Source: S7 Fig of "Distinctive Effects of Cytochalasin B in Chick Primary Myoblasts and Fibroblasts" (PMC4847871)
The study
The authors treat primary cultures from the pectoral muscle of 11-day chick embryos, which contain both fibroblasts and myogenic cells, with cytochalasin B (CB, 5 µM), a drug that inhibits actin polymerization. They compare short (30 min) and long (72 h) treatment, and examine cells after the drug is washed out.

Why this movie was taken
It follows live cells after the long treatment. Cultures were grown for about 24 h, kept in CB for 72 h, then returned to normal medium. Single panel, phase contrast, no fluorescent markers; grey levels do not report any protein. In the starting frame, the paper's descriptions identify the flat cells with finger-like protrusions as fibroblasts and the globular cells as myogenic. The printed clock (h:min:s) runs from 72:00:00 to 73:39:30 over 200 frames, about 30 s per frame if evenly spaced. The clock appears to count from CB addition; the exact moment of washout is not marked. Scale bar 10 µm.

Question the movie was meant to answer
What happens, if anything, to the shape of each cell type after CB is removed, and when?

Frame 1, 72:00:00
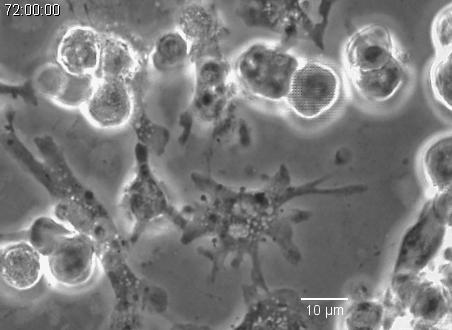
This culture mixes fibroblasts and myogenic cells from embryonic chick pectoral muscle. Normally, fibroblasts spread and crawl by polymerizing actin into broad lamellae anchored at adhesions, while myoblasts become spindle-shaped, align and fuse into elongated myotubes. Cytochalasin B blocks filament growth at actin's fast-growing end, so after 72 h both cell types have lost the network that supports protrusion and distributes tension. The washout tests whether each type can rebuild its shape, and how soon.

The cells still hold their drug-altered forms. The central fibroblast remains flat and attached, but its margin has drawn back between many blunt, sometimes branched fingers radiating from a granular, vesicle-rich body. Such arms are probably held out by microtubules and remaining adhesions after the cortex contracts. The myogenic cells are globular, many about 10 µm across and often clustered; their strong phase halos show that they stand tall, with little spreading on the substrate. One globe of a touching pair is crossed by alternating scan lines confined to it, so it moved within this single frame, probably a muscle twitch. Whether the touching globes are fused or merely adherent cannot be judged in phase contrast. If actin assembly resumes, I would expect fibroblasts to extend thin lamellae between their fingers first, because they already have footholds; myogenic cells must re-establish adhesion and polarity. One frame cannot show whether recovery has begun.

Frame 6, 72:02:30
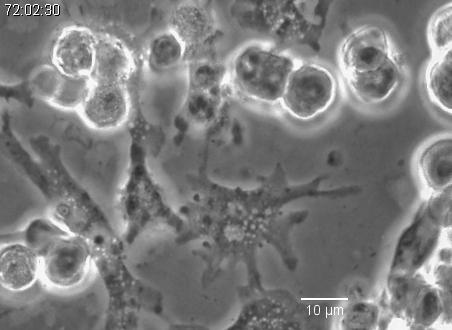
The fibroblasts have begun to rebuild their margins within two and a half minutes, while the myogenic cells have not. In the central fibroblast, thin cytoplasm now bridges some gaps between fingers: the isolated-looking dark tip on one side has joined the neighbouring arm through a pale web, the fingers on the lower side are becoming webbed, and several blunt tips have turned paler and blended into a flatter edge. A fibroblast above it is filling the notch between its arms, and the compact cell beside it is losing its bright lower halo as its body flattens and broadens.

Freed of the drug, filaments can again grow at their fast ends, so branched actin is probably pushing membrane out between existing footholds, as expected earlier. Some paling could come from a slight focus change, but the filled gaps could not. The globular cells keep their outlines and strong halos, so any actin recovery inside them has not yet produced spreading.

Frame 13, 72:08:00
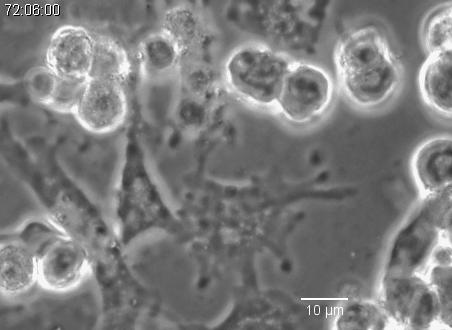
The fibroblasts keep spreading, and the compact cell beside the central fibroblast has changed most. At 72:00:00 its body hung between three narrow arms; by 72:06:00 on the printed clock its waist and lower notch have filled, and its lower body has widened from about 7 to 11 µm, leaving an almost solid triangle. Regrown branched actin is probably pushing thin cytoplasm between footholds that the arms already held. The central fibroblast is slower: its upper fingers pale into thin cytoplasm, while its long arm and outer lower fingers stay anchored, some ending in rounded dark knobs, with concave gaps between them. Steady loss of focus exaggerates the fading of its vesicles, but it cannot fill the compact cell's notches.

The myogenic cells do not spread, yet several twitch. The larger globe of the central pair changes its interior for one frame at 72:03:00, a globe in the cluster at the field edge condenses at 72:05:00, and the globe beside the vesicle-rich fibroblast does so at 72:06:00. Such brief, reversible condensation suggests working contractile machinery without a spread shape. Because the washout time is unmarked, the lag before spreading remains uncertain.

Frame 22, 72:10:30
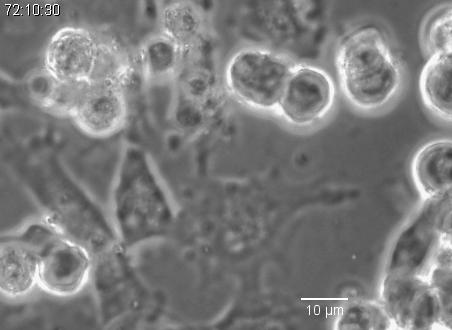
The central fibroblast is joining its fingers into a continuous margin between 72:06:00 and 72:10:30. The short finger below the long arm loses its dark tip mostly between about 72:07 and 72:09, and a smooth concave edge now sweeps from the long arm toward the lower finger that ended in a dark knob. The knob fades, but at 72:08:30 a thin finger still reaches the same spot, so this foothold has probably been kept while the space beside it filled. Focus has drifted, yet the long arm stays visible and the new edge persists, so blur alone does not explain the change.

Thin cytoplasm has probably spread between these anchors as branched actin regrew, absorbing the shorter finger. Recovering actomyosin tension could smooth the margin into an arc between the points that still hold, with the long arm fixed by adhesions and perhaps microtubules.

The myogenic cells stay globular without spreading, consistent with fibroblasts responding first from existing footholds.

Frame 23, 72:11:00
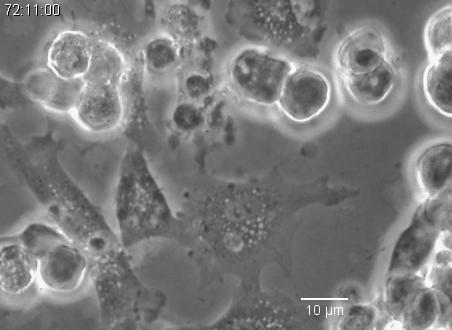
The fibroblasts probably changed little in these 30 s; most of the apparent change is recovered focus, since vesicles and edges sharpen in cells across the whole field at once. The clearer view does test the last note. The central fibroblast's short lower finger does not reappear, so it has truly been absorbed, and the new margin runs from the long arm to a fine point where the knobbed fingertip had stood. That favours thin cytoplasm filling the space between two kept footholds over withdrawal of the whole finger. Its granular body, packed with vesicles, now sits within thinner cytoplasm that continues into the long arm, whose ragged tip remains in place.

Smooth concave margins linking fixed points are typical of cells whose contractile cortex pulls between adhesions, so regrown actin is probably carrying tension again as well as supporting thin cytoplasm. Without an actin marker, that remains inference.

The myogenic cells stay globular. In the pair nearest the field edge, two overlapping globes, a dark inclusion and vacuoles become clearer; this is sharper optics, not division or recovery. They still show no spreading footprint.

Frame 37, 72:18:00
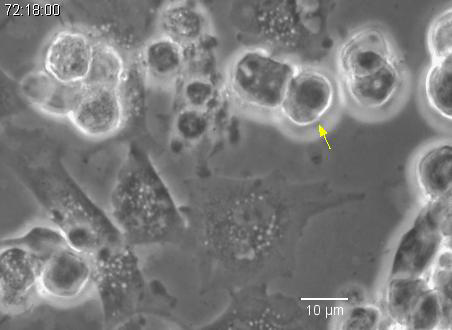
One globular myogenic cell, marked by the authors' arrow, is contracting repeatedly while staying round. Its dark interior condenses at 72:13:30, leaving a clear rim, re-expands by 72:14:30, condenses again at 72:15:30, relaxes by 72:17:00 and is partly condensed now. Its attached neighbour barely changes, so this is not focus drift. It is not alone: a globe at the field edge and the cluster below it also twitch, at 72:13:00 and 72:13:30, fast enough to break into scan lines confined to those cells. Round muscle cells fixed after the same 72 h treatment still show striated α-actinin, so sarcomeric contraction is likely; slower cortical actomyosin pulses fit the speed less well. Sampling every 30 s can miss beats, so no rate follows, nor can I tell whether washout started it.

The fibroblasts, meanwhile, are spreading. The central cell has filled the notch beneath its body, and the neighbouring triangular cell has broadened. The central cell's long arm swells into a dark club around 72:14-72:15, then thins to a taper above a wider sheet by 72:16:00, probably as cytoplasm spreads out of it into the lamella. Its tip stays in place, so the arm is still an anchor.

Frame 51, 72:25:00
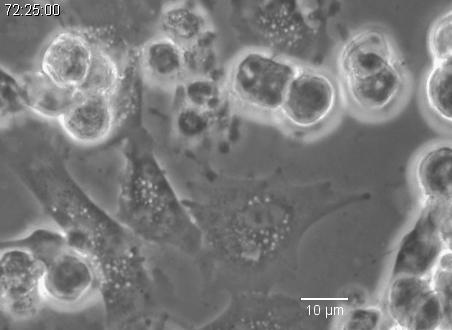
The fibroblasts are moving from filling gaps to directional protrusion. The triangular cell sends a thin lamella toward the central fibroblast; it shows as a small tab by 72:20:30 and broadens through 72:22:30, while the cell's opposite flank narrows and its vesicle-rich body becomes elongated. Regrown branched actin probably drives the front, and actomyosin tension draws in the flank, an early sign of restored polarity. The central cell's thinned long arm still ends in a small dark tip at the same place, above a steady concave margin, so the arm remains anchored.

The arrowed myogenic cell condenses again at 72:20:30 and 72:23:00 and is relaxed now, so its cycling continues without spreading. Beside the myogenic cluster, a dark, lobed body enters from the field edge by 72:21:30 and then tapers against its outermost pale globe. That is too sudden for crawling; a loose cell probably drifted in, although contraction of a cell extending out of view is possible. The cluster's lower globe also moves, shifting almost 3 µm toward that side.

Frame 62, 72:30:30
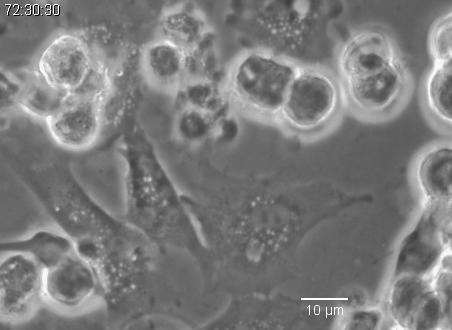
The triangular fibroblast is turning into a spindle. Its ragged flank facing the gap smooths into a single taut edge by about 72:28, its body narrows, and a brighter halo along the opposite flank suggests that this edge is thickening as it draws in. Recovered actomyosin is probably pulling both sides inward between adhesions at the two ends. The sideways lamella I emphasized has not grown into a leading front, so elongation describes this cell better than directed migration. The central fibroblast keeps its long arm and concave margin.

The arrowed myogenic cell condenses again at 72:26:00 and 72:29:30, and is relaxed now, still round. In the cluster above the spindle-shaped cell, the lower globe moves steadily away from the granular flat cell beside it by almost 3 µm, about 0.5 µm per minute, while the upper globe moves only about 1 µm and the outermost pale globe narrows. These globes do not spread, so they are probably being carried or pulled by attached neighbours. The pull has been faster since the dark lobed body reached the cluster, which makes that body a candidate, although contraction within the cluster could contribute.

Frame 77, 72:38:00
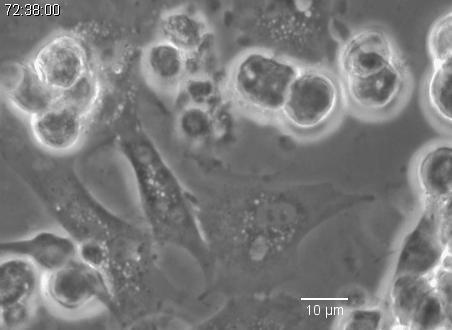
The spindle-shaped fibroblast keeps narrowing: its gap-facing flank draws in by about 2 µm at mid-body and bows into a smooth inward curve, while its two ends stay in place. A second rounded gap sharpens between its lower end and the neighbouring fibroblast. Margins arched between fixed points suggest that recovered actomyosin tension, carried by adhesions, now shapes these cells more than protrusion does. The central fibroblast's long arm keeps its tip in place.

One myogenic globe starts to change shape. The globe beside the vesicle-rich fibroblast had only a small flange at 72:30:30, but by about 72:34:30 a thin tail runs from it along the substrate. The same globe condenses for one frame at 72:33:00, so it is probably a muscle cell, and the tail may be an early step toward spindle form; an underlying cell could also supply it. The arrowed globe contracts again at 72:34:30 and stays round.

The myogenic cluster beside the spindle is being deformed as well as displaced. Its lower globe shifts by about 4 µm and its upper one by about 1 µm, while the side between them tightens into an arc. The dark body leaves view by 72:33:00, in the direction the cluster moves, so pulling by an attached cell is plausible.

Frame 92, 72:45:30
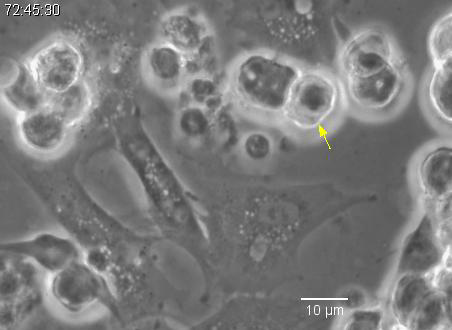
The arrowed myogenic cell keeps contracting without changing its round outline: its interior is condensed at 72:40:30, 72:44:00 and 72:45:30, and relaxed at 72:42:00 and 72:43:00. At 72:40:30 and 72:44:00 scan lines confined to it show that it moves within a single frame, as fast as a twitch. Its contractile machinery evidently works before the cell can spread, which fits myofibrils that survived the drug. The tailed globe goes further toward a muscle shape: its tail is now about 8 µm long and thicker at the base.

A loose body about 5 µm wide drifts in. It first shows out of focus against the arrowed globe at 72:38:30, passes over the larger neighbour by 72:39:30 and settles several micrometres away by 72:43:00, so it is a floating cell or fragment rather than something the globes shed.

In the cluster beside the spindle fibroblast, the lower globe shifts another 3 µm while the upper one moves about 1 µm, so sustained pulling continues. At the field edge below, another globe, already two-lobed, loses its outline within 30 s at 72:39:30 and breaks into dark clumps. That is abrupt for active spreading; rupture or collapse is more likely.

The fibroblasts largely hold their shapes, with taut arched margins, suggesting tension and adhesion are near balance.

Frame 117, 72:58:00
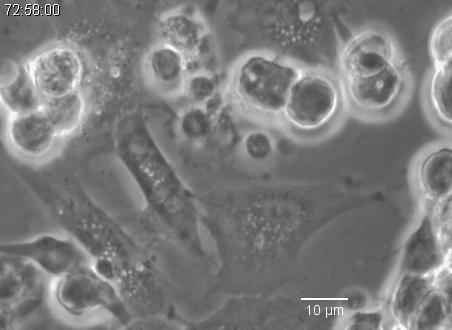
The spindle-shaped fibroblast is now protruding from its lower end, so the near-balance in my last note was only a pause. From about 72:49:30, thin, uneven cytoplasm fills the lower part of the large gap beside it, closing that end by roughly 5 µm, and the smaller gap below loses its outline by 72:52-72:54. The cell's lower end reaches several micrometres farther. Regrown branched actin is probably driving a ruffling lamella, although the adjoining fibroblast could supply part of the sheet. In the central fibroblast, a pale vacuole-like body shrinks abruptly by 72:49:30, through emptying or closure of a thin spot, while the long arm's tip persists.

The formerly arrowed myogenic cell shows no clear condensation in this interval, so its contractions may have slowed or weakened, although beats between frames would be missed. Other globes still contract: the tailed globe draws its interior into a dark core with a pale rim at 72:49:30 and again now. It is therefore probably a muscle cell, and its tail has thickened. In the displaced cluster, the lower globe shifts another 2-3 µm. The remaining globes do not spread, so fibroblasts remain ahead in recovery.

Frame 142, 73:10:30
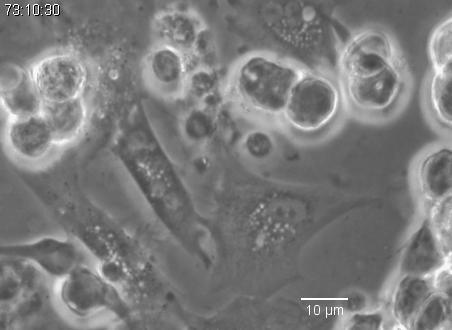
The spindle-shaped fibroblast is trading its lower sheet for a straighter, tapered form. The sheet beside the large gap ruffles at 73:02-73:04, then thins or withdraws by 73:08:30, leaving one taut flank and a dark, pointed lower end. The protrusion I described last time was therefore transient. At the upper end, pale clefts widen against the granular flat cell from about 73:04, so contraction is probably loosening that contact while actomyosin draws in the flank, although small ruffles there could also look bright.

The central fibroblast is instead advancing. A dark round fold appears at its upper margin at 73:01:30, draws out into a bar along the margin and fades by about 73:07, as a ruffle would, and by 73:10:30 a thin edge lies up to about 5 µm farther toward the small globes, probably a lamella driven by branched actin. The long arm loses its dark tip after about 73:06, suggesting that this persistent foothold is finally flattening or releasing; the arm still remains as a faint taper.

The myogenic cells stay globular but keep twitching. The arrowed cell condenses weakly at 73:02:30, and the pair of globes nearest the field edge narrows for single frames at 73:05:00, 73:07:30 and 73:09:30. The displaced cluster moves only about 1-2 µm, so the earlier pull has eased.

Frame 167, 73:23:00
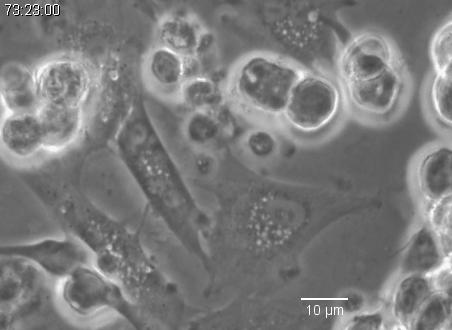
The spindle-shaped fibroblast is separating from its neighbours and tapering, as actomyosin tension probably peels weak contacts while stronger adhesions hold. The separate pale clefts at its upper end join into one continuous bright seam against the granular flat cell. Its lower end narrows into a fine tail, and the pale slit beside it largely closes. By 73:17:00 a thin strand spans the gap to the vesicle-rich fibroblast below; it could be a retraction fiber left by the withdrawn sheet or a new fine protrusion.

The central fibroblast stays broad. Its long arm shows a dark tip again at 73:17:00 and now, so I was wrong to suggest that this foothold was releasing. A dark body with its own halo appears near its lower edge at about 73:19:30 and moves some 6 µm inward by 73:23:00, more like a loose fragment drifting over the cells than a ruffle.

The arrowed myogenic cell condenses at 73:12:00 and 73:18:00, and faintly at 73:15:30, relaxing by the next frame where I checked; the pair nearest the field edge twitches at 73:14:00, fast enough to break into scan lines. Contraction thus continues in globes that do not spread. The displaced cluster's lower globe moves about 2 µm farther away, and its upper globe's interior becomes folded by 73:17:00, indicating internal rearrangement.

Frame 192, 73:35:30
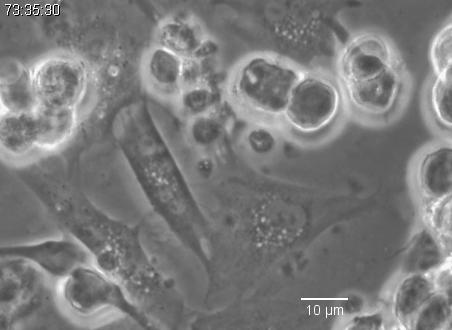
The spindle-shaped fibroblast is losing its upper contact with the granular flat cell. The bright seam between them holds through 73:28:00, then opens by 73:29:00 into a rounded, pale pocket roughly 4-6 µm across that changes little afterward. So quick an opening supports my earlier cleft reading over ruffling. Weak adhesions probably failed under actomyosin tension, and the pull then eased. The fine strands crossing the pocket could be retraction fibers, although a thin, ribbed lamella growing from the spindle's end remains possible. The cell keeps its narrow body and tapered tail.

The central fibroblast's long arm becomes broader and fainter at its base, and its dark tip is indistinct now; earlier reappearances make release uncertain. The loose dark body near its lower margin has become several small pieces.

The arrowed myogenic cell condenses at 73:27:30 and 73:30:00, dark core and pale rim, and has relaxed again by 73:28:00 after the first. The pair nearest the field edge deforms briefly at 73:32:00. The larger globes nevertheless stay round, so contraction alone does not restore a spread shape. The displaced cluster moves less than 1 µm more, with further granular rearrangement inside its lower globe; recovery of spread shape still belongs mainly to the fibroblasts.

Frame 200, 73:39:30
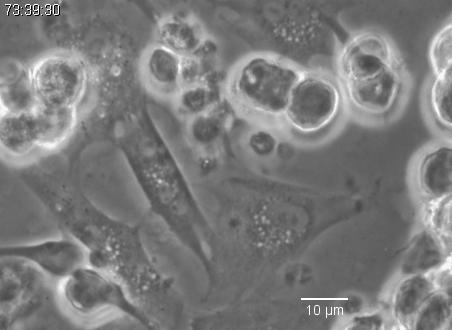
The myogenic cells are still contracting while they remain round. The arrowed cell, marked again, has a condensed core and pale rim only at 73:37:30, and the video-scan lines confined to it show movement within a single frame. That speed favours a sarcomeric twitch over a slow cortical pulse. A globe at the field edge condenses at 73:39:00 and relaxes by 73:39:30, so surviving contractile machinery is not unique to one cell. The tailed globe beside the vesicle-rich fibroblast keeps its long tapering process, the clearest departure from roundness among the contractile globes.

The pale pocket at the spindle fibroblast's upper end shrinks to a small spot by 73:37:00, and its ribbed end merges with the granular flat cell. Sheets probably closed or overlapped there, so my claim of lost contact was too strong. Along the central fibroblast's arm, a dark body shifts about 5 µm to the tip, perhaps a ruffle or loose fragment, which makes the dark tip weak evidence of a foothold.

Over the 99 minutes, fibroblasts regained some protrusion and tapered form; most myogenic globes did not visibly spread.

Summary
Fibroblasts hold their shape by balancing actin-driven protrusion, contractile tension and adhesion. After 72 h of CB they were left as fingered, arborized cells. Between 72:00:00 and 72:11:00, thin cytoplasm filled most gaps between fingers, probably through regrown branched actin; some short fingers were absorbed, while the long arm and one lower fingertip stayed as corners of the new margin. Smooth margins then arched between attachment points, as expected if actomyosin tension had returned. The compact cell beside the central fibroblast was already triangular by 72:06:00 and elongated by 72:30:30. It protruded transiently near 72:58 and was a narrow spindle by 73:10:30. The central fibroblast stayed broad, and its upper margin advanced between 72:58 and 73:10:30.

Most myogenic cells stayed globular but many contracted. The arrowed globe condensed in at least 18 frames between 72:13:30 and 73:37:30, usually for a single frame, with a quiet or weaker spell from about 72:46 to 73:02. Its neighbour, the pair nearest the field edge, globes at the edge and the globe beside the vesicle-rich fibroblast also twitched, some within the first six minutes. That last globe had only a small flange at 72:30:30, then a tapering tail from about 72:34:30 that reached about 8 µm by 72:45:30 and persisted to the end.

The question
The movie answers this partly. Fibroblasts clearly recover: the compact cell fills in within six minutes of the movie's start, and the central cell's fingers give way to continuous flat margins within about eleven. Frames at 72:30:30 and 73:10:30 show later elongation and protrusion. Most globular myogenic cells, including the large doublets, remain round at 73:39:30. The tailed globe suggests that some may begin elongating after about 35 min, and its twitches make it probably myogenic. A tail is not proof of recovery, however: a round muscle cell fixed after 72 h in CB, in another movie of this study, also carries a thin process. The true delay after washout is unknown because washout is unmarked. Without a live culture kept in CB alongside, the movie alone cannot prove that removal caused the changes, and 99 minutes cannot exclude later myogenic recovery.

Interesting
1. The arrowed globe already shows scan-line distortion confined to it at 72:00:00, and several others twitch by 72:06:00. Contraction was therefore probably under way before or alongside the first fibroblast recovery, using sarcomeres that survived CB; the study's fixed round cells do show striated α-actinin. I am fairly confident of fast movement, less so of its cause. Fast imaging before and after washout, with calcium and α-actinin reporters and blebbistatin, would test this.

2. The lower globe of the cluster beside the spindle fibroblast travels roughly 19 µm while staying round, speeding from about 0.2 to 0.5 µm per minute around the time a dark lobed cell touches the cluster at 72:21. Neighbours may reposition myogenic cells by pulling on them. The displacement is clear; its source is uncertain. Traction microscopy, cutting contacts with a laser, and washout of myogenic cells cultured alone would test it.

3. The tailed globe twitches and elongates at once, so polarity may return before the body flattens and without contraction stopping. The tail is clear, but it could belong to an underlying cell. Following it for hours, then staining for desmin, actin and microtubules, would settle what it is and what supports it.

